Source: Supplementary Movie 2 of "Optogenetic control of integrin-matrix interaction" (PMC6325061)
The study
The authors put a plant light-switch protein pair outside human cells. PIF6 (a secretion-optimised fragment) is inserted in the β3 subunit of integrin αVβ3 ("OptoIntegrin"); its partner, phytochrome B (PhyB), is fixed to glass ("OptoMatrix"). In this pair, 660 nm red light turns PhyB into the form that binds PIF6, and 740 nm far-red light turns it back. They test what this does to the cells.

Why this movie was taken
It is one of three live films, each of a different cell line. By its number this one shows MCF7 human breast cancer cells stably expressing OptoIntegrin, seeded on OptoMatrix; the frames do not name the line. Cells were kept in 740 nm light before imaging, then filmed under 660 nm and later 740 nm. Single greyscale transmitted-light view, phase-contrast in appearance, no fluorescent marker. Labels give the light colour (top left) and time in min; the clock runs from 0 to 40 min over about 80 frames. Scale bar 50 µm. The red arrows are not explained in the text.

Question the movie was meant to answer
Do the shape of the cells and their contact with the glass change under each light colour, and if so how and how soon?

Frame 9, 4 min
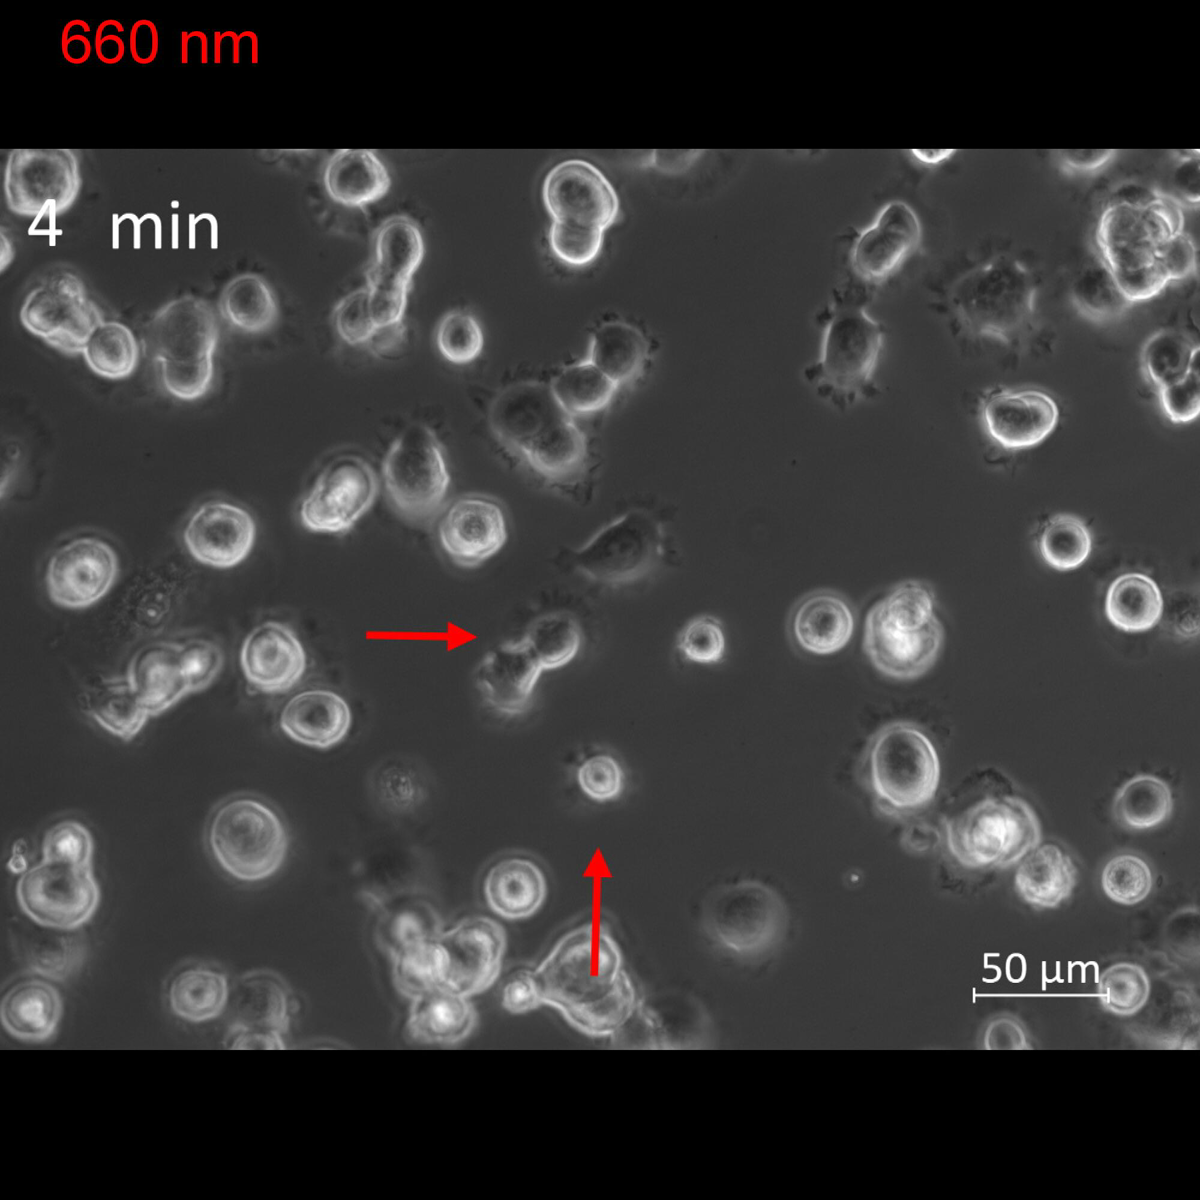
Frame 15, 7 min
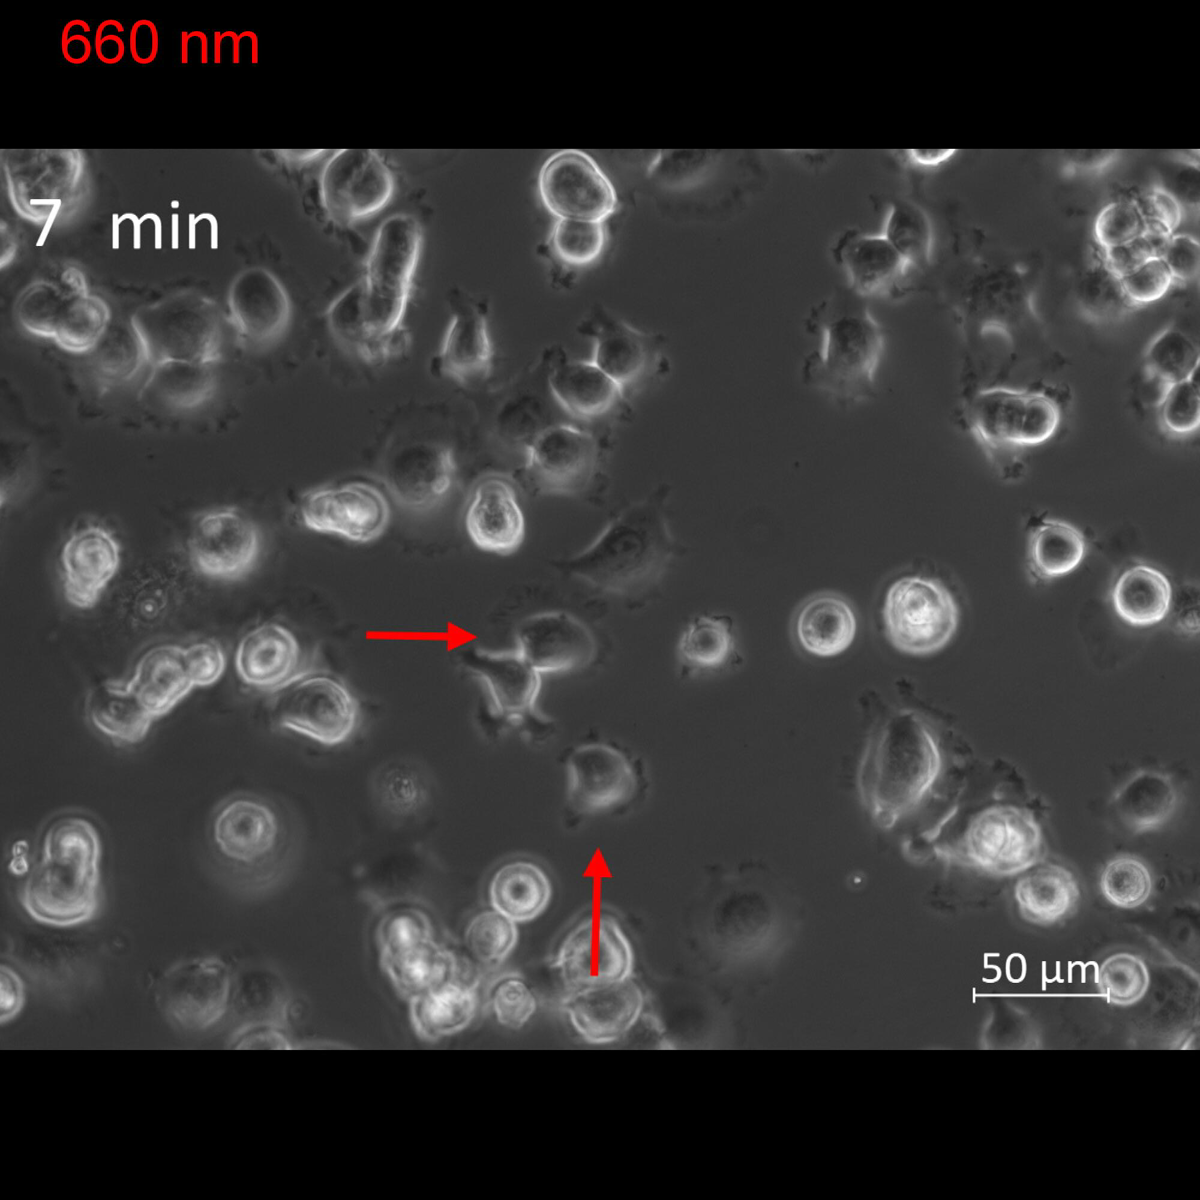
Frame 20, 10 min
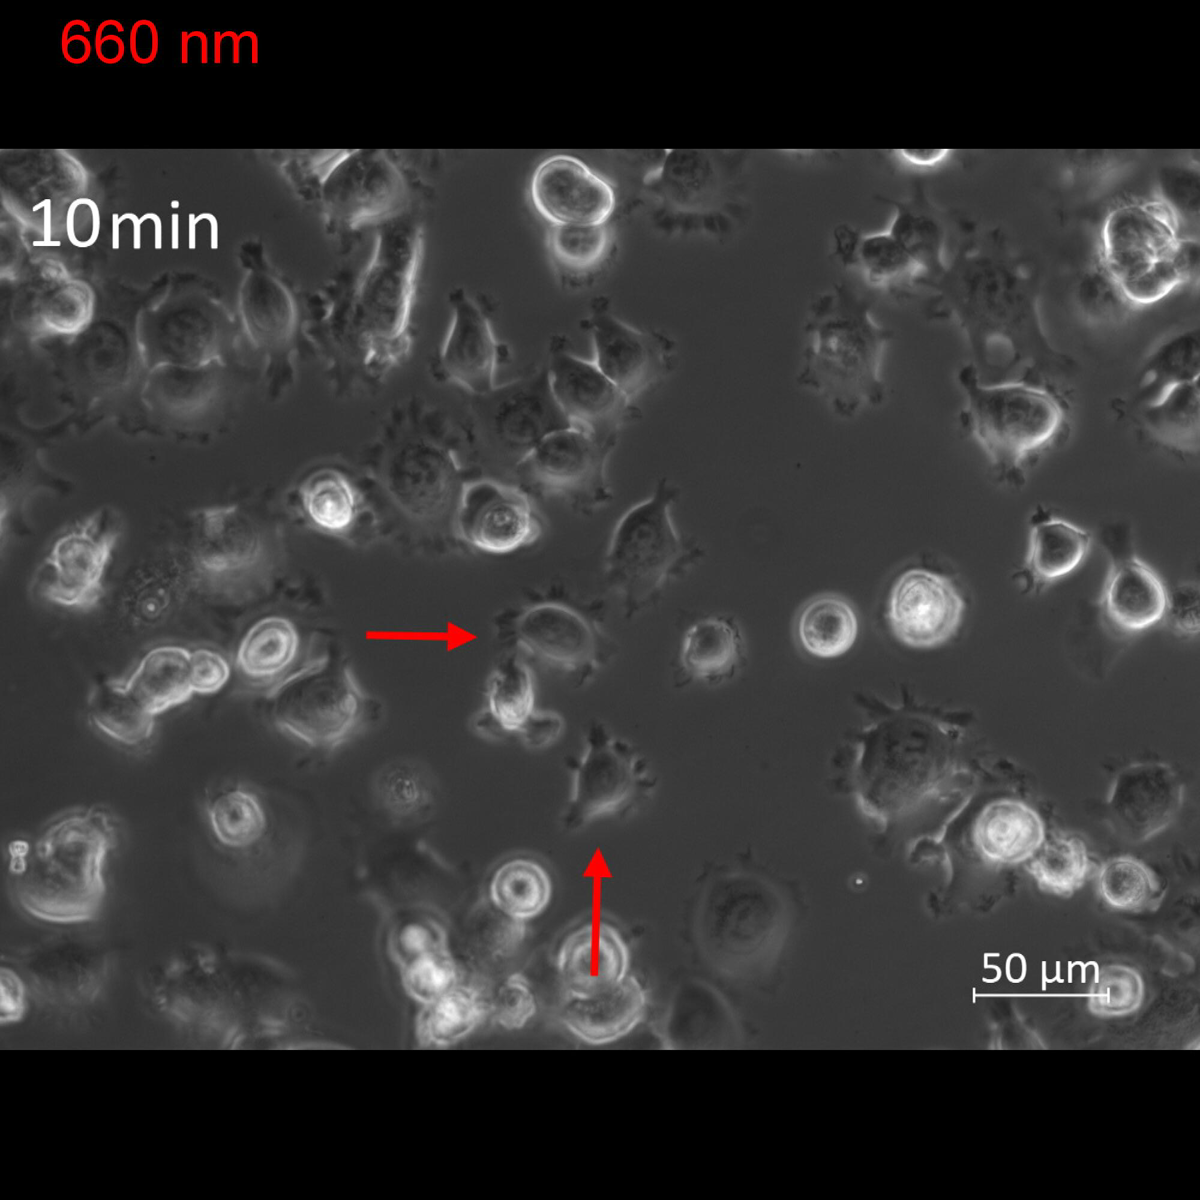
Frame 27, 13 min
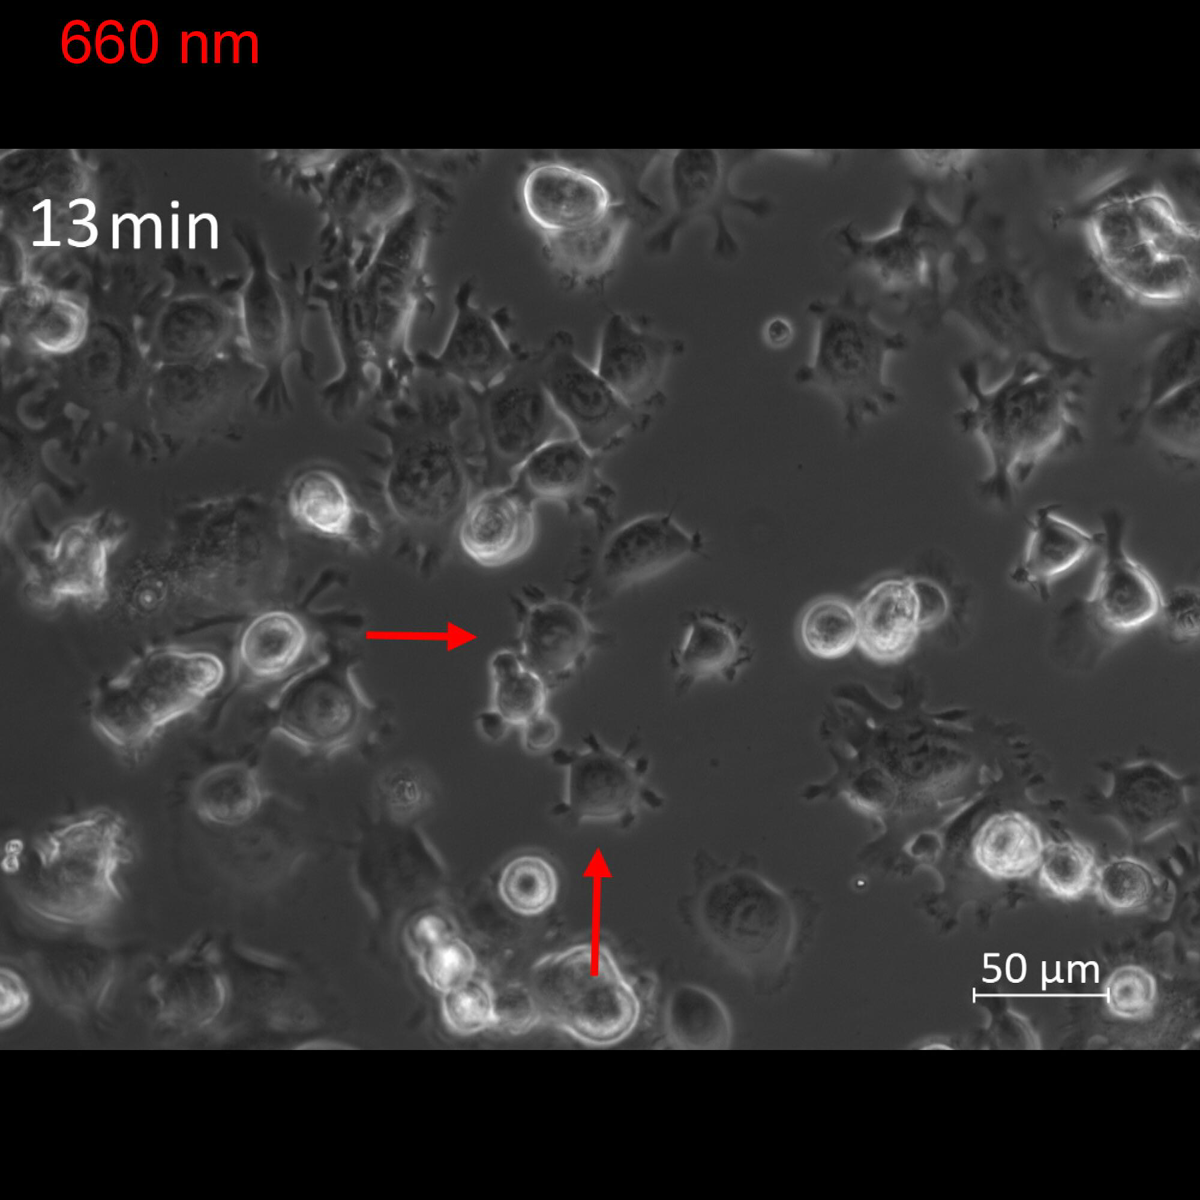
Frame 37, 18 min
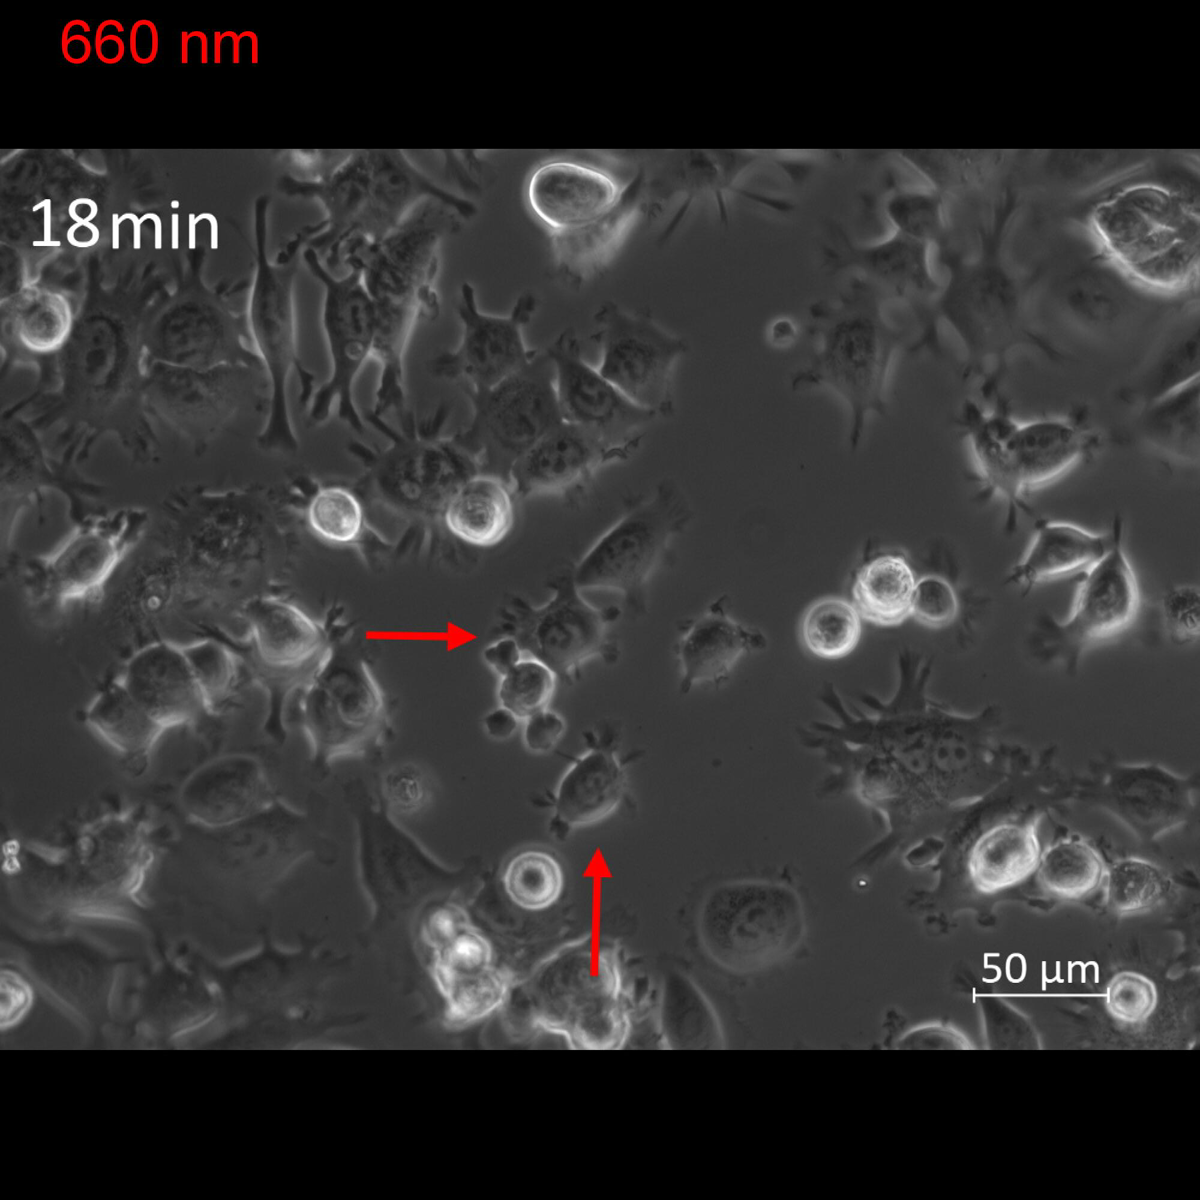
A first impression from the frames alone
Continuous ragged fringe breaks into regularly spaced radial fingers at about 9-13 min in several separate cells. At 7-9 min these cells have a nearly continuous dark, scalloped fringe set away from the body. By 10-13 min the same margins are separate radial fingers, and several cells change within a few minutes of each other although they began spreading at different times. Spreading cells on natural matrix are known to pass from fast isotropic spreading to a contractile phase. The shared timing here could be such a switch, or a limit set by the PhyB surface, such as bonds clustering or being pulled off under load. Whether timing follows light onset or each cell's own start of spreading would separate these.

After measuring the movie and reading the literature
Ragged cell margins become fingers as cells spread
As cells spread on a light-activated surface, the ragged rim of some of them gives way to separate anchored fingers, but in eight cells measured this was spread over several minutes rather than happening together.

A rounded cell landing on an adhesive surface pushes out a thin sheet, then holds on at separate points. The first reader saw ragged rims turn into radial fingers at about 9-13 min and asked whether several cells switch together.

The evidence against shared timing comes first. In eight finger-forming cells, half of the final finger number is reached anywhere from 3.5 to 12.5 min; depending on threshold, two to four of the eight fall in the claimed window. One cell has anchors by 4 min, loses most and regains them. A ninth keeps a thin fringe throughout 660 nm light and shows clumped anchors only after far-red begins.

The change of shape itself is real. In the radial cell a faint scalloped rim at frame 19 becomes dark fingers at frame 20, from 3 to 10 in one step; it is the only one of nine cells with so sharp a change. In the upper-left pair and the large right-hand cell the change is gradual: dark anchors hold their place while bright concave edges sink between them. Spacing is about 11-14 µm in four cells, and only roughly regular.

Movement across the field does fall at frames 14-16 and rise at 17-20. I first took this as a possible shared cue. After local registration all 12 spreading-cell boxes rise, but so do four of five controls, including debris and unspread round cells, and the same test finds a burst in Movie 3 at another time. It cannot be credited to finger formation. Nor does each cell's own fringe onset predict its finger time, though the detector is crude and eight cells are few.

HEK-293T cells gain anchors with concave edges without a clear fringe stage; HeLa cells have spikes from the start. The paper's Supplementary Fig. 7 shows fixed HeLa cells on the same surface with radial paxillin streaks and actin spikes, and edge clusters on fibronectin too. It makes adhesion at the fingers plausible, but is not this cell line or this time.

Short lamellae separated by concave edges, in cells that spread asynchronously, are described on natural matrix, as are large late retractions and maturation of β3-integrin filopodia adhesions. The best reading is this familiar change, met here on an engineered ligand. Tension, integrin clustering and any limit set by PhyB are untested; a myosin inhibitor, varied PhyB density and a fibronectin film would be needed.

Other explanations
1) One field-wide cue at 8.5-10 min. For: 12 of 12 spreading-cell boxes rise after the lull. Against: only 7 of 12 stand above later frames; 4 of 5 non-spreading controls rise as well; same test positive in Movie 3 at another time; finger times span 3.5-12.5 min. About 8% as a biological cue; small medium, focus or handling changes could explain the rise and were not separated.
2) Fingers only become visible as body and focus change. For: the bead sharpens and debris and blob frames also change more at 18-20. Against: no sharpness step in debris or blob; concave edges move inward; C loses and regains anchors. Likely adds contrast; about 10% as main cause.
3) PhyB bonds clustering or failing under load set timing and spacing. For: designed ligand. Against: paxillin clusters also line the edge of HeLa cells on fibronectin. Not tested; about 10%.
4) Anisotropic spreading from the start, no switch. For: B, C and D reach half-maximum soon after their first fringe, and HeLa has spikes from the start. Against: A. This overlaps the best explanation and may hold for several cells.

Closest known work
Nearest: PMC6310885 (opened, passages). Anisotropic cells spread by several short lamellae separated by concave edges, asynchronously; myosin-dependent retraction put at about 20 min. Same mixture and asynchrony; differs in cells and natural matrix. Left as new: only that this margin change is seen in the MCF7 OptoIntegrin film on a PhyB ligand.
PMC2581916 (opened, passages): isotropic P1 protrusion gives way to P2 with large retractions, with an abrupt local change in edge kinematics. Same kind of transition; fibroblasts, faster imaging.
PMC4167701 (opened, passages): β3-integrin filopodia adhesions mature where the neighbouring lamellipodium cycles. Candidate mechanism; fibronectin and tagged β3.
PMC6097145 (abstract only): PhyB-based red-light cell-material binding.
PMC6325061 (source, opened).

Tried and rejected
Shared burst at frames 18-20 as evidence of a biological switch: rejected after debris, blob and round-cell controls rose too and Movie 3 gave its own burst. Gradient-direction finger detector: dropped, it missed visible fingers in C, D, G, I. Fixed-box dark-area onset: neighbours enter the boxes. Splice, gain step and sudden refocus: tested, not found. Search for a membrane-tension paper on the spreading switch: nothing relevant.

